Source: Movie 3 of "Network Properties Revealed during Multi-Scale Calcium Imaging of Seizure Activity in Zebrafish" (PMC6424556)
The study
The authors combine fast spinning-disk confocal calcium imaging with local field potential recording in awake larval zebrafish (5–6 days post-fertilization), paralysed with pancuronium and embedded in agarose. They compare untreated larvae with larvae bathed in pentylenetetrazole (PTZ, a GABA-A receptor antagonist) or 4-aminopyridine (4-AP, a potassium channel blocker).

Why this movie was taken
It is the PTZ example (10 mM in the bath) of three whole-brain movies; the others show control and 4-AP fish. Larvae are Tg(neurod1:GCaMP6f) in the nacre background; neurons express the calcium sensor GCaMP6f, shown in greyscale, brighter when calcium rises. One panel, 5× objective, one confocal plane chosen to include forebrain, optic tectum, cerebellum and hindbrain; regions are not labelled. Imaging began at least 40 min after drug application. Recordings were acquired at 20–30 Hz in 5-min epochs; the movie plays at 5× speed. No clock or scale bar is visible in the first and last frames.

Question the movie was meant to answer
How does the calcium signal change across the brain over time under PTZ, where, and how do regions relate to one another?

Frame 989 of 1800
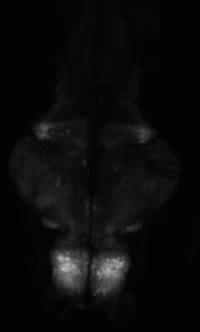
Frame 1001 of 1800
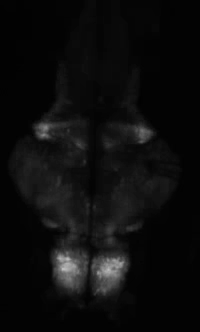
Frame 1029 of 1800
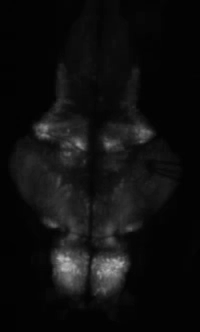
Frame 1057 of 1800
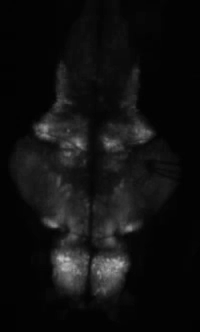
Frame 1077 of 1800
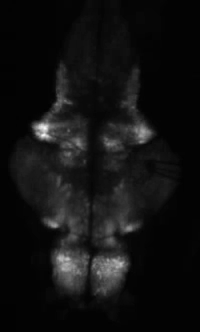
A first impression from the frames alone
Hindbrain bands may be partly the output or sister population of the granule cells, not an independent seizing region. Seen: the lateral hindbrain bands rise with the lateral cerebellar patches, peak at about the same time, respond weakly to the later bursts and decline with them. Established: granule cells of the eminentia granularis and caudal cerebellar lobe send axons to the crista cerebellaris over the dorsolateral hindbrain, and the neurod1 reporter labels granule cells. Inference: some 'hindbrain recruitment' could be calcium in granule-cell axons or in caudal-lobe granule cells, which would change the reading of inter-regional coupling. Late frames resolve discrete puncta and short transverse bars in the bands, so somata probably also contribute.

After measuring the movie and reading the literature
Zebrafish "hindbrain" seizure signal may be partly cerebellar
In one zebrafish larva having drug-induced seizures, the strips measured as "hindbrain" brightened partly in step with the outer cerebellum, as shared fibres or shared drive would make them do, but most of their rise came earlier and separately, and the movies cannot show which cells produced it.

What decides this was not available: soma-targeted GCaMP, silencing one eminentia granularis (EG), or an atlas. The one extra timing test I could run went against the simplest version of the idea.

The question is fair. The paper's "hindbrain" ROIs sit on the paired lateral bands behind the cerebellum (Fig. 1E), where EG and caudal-lobe granule cells are known to send axons to crest cells.

The observation is half right. In this single PTZ fish bands and EG start, peak and fall together. They do not rise together: from frame 1006 to 1057 EG is flat while the bands gain 21 and 12 grey levels. EG axons alone cannot produce that.

Something does tie them. In four late bursts the bands step up on the side where EG is stronger in three, and the bars in all four; medial hindbrain never does. Only one burst is right-dominant, so the switch of side rests on that one. Right-minus-left slopes of EG and bands correlate at about 0.5 in three of three windows; medial hindbrain, cerebellar corpus and equidistant tectum show no positive match. Adding same-side EG improves held-out prediction in 11 of 12 tests, yet opposite-side EG does better in 5 of 12. EG axons are bilateral, so this does not exclude them, but it weakens a same-side claim. Fitted shares are too collinear to count as measured.

In the 4-AP movie the bands answer in 19 of 19 transients. But they reach half-rise before EG in 34 of 36 measurements, and 10% in 33 of 36, by about half a kept frame. Faster axonal calcium, caudal-lobe cells or a common input would all do that; EG somata leading a target would not. The paper's 4-AP matrix also shows low cerebellum-hindbrain synchrony, unlike this movie. Control bands are silent.

So a link between bands and lateral cerebellum is seen, in one PTZ and one 4-AP fish; its carrier is untested. I put a granule-axon share plus a separate component at about one half, common input at about a third.

Fig. 4A already plots the two-step cerebellum and ramping hindbrain, but the paper never discusses granule axons. Its "hindbrain last" ranking covers 30 events in 7 fish and I cannot overturn it from one. The nearest paper, PMC4599943, gives the anatomy; what is new is a caution about what that ROI measures.

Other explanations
1. Common input or synaptic coupling to neurod1-positive hindbrain cells or other afferent fibres, no axonal granule signal needed (about 35%). For: 4-AP lead of bands in 34 of 36 and 33 of 36 at 10% rise; EG L-R r 0.98; ramp without EG. Against: no step in adjacent medial hindbrain in 4 of 4 bursts; known projection.
2. Bands entirely granule-cell axons or LCa granule cells (about 10%). For: LCa could ramp while EG is flat and could lead it. Against: caudal rows ramp like medial hindbrain; puncta.
3. Independent hindbrain recruitment only, unrelated to EG (about 4%). For: ramp. Against: right-left covariation and 19 of 19 shared 4-AP transients.
4. Glare, drift, codec (about 1%). For: one equidistant tectal ROI marginally passes its null. Against: flat flanks, no R-L covariation there.

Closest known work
Nearest: PMC4599943 (opened, passages): EG and LCa granule axons turn caudally to crest cells in the crista cerebellaris, EG bilateral, LCa ipsilateral. Same anatomy, no activity or seizures. Left as new: only the activity relation in one PTZ and one 4-AP movie and its consequence for the ROI labels.
PMC13249537 (opened, passages): same projection by Vglut1 at 5 dpf; development.
PMC10368569 (opened, passages; review): these axons as direct cerebellar efferents.
PMC5465210 (opened, passages): PTZ imaging with cerebellum and medulla as separate regions; no axonal component in passages read.
PMC11255392 (opened, passages): granule, olive and Purkinje responses to light; not seizures.
PMC7035958 (opened; none of cerebell, hindbrain, granule, neuropil found).
PMC3250405 (search result only): neurod reporter in cerebellum and hindbrain, so hindbrain somata are plausible.

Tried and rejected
Rejected: bands as a copy of EG (plateau); glare, drift, codec. Came out against or unclear: 4-AP timing; opposite-side EG better in 5 of 12 held-out tests and same-side EG worse than none for band_R in event 2; raw-derivative partial correlations favour contra for the right band and bar at first onset and in event 2; no band step in burst 3; bar right-left test in event 2, p 0.109; extrapolated jumps unclear, their null windows reach into the bursts. My earlier 'third to a half' share is withdrawn as a measurement. Real seconds per frame not relied on: at 5x the first event would outlast any in Fig. 2D. Searches found no report of this claim; closed-access papers not reachable.

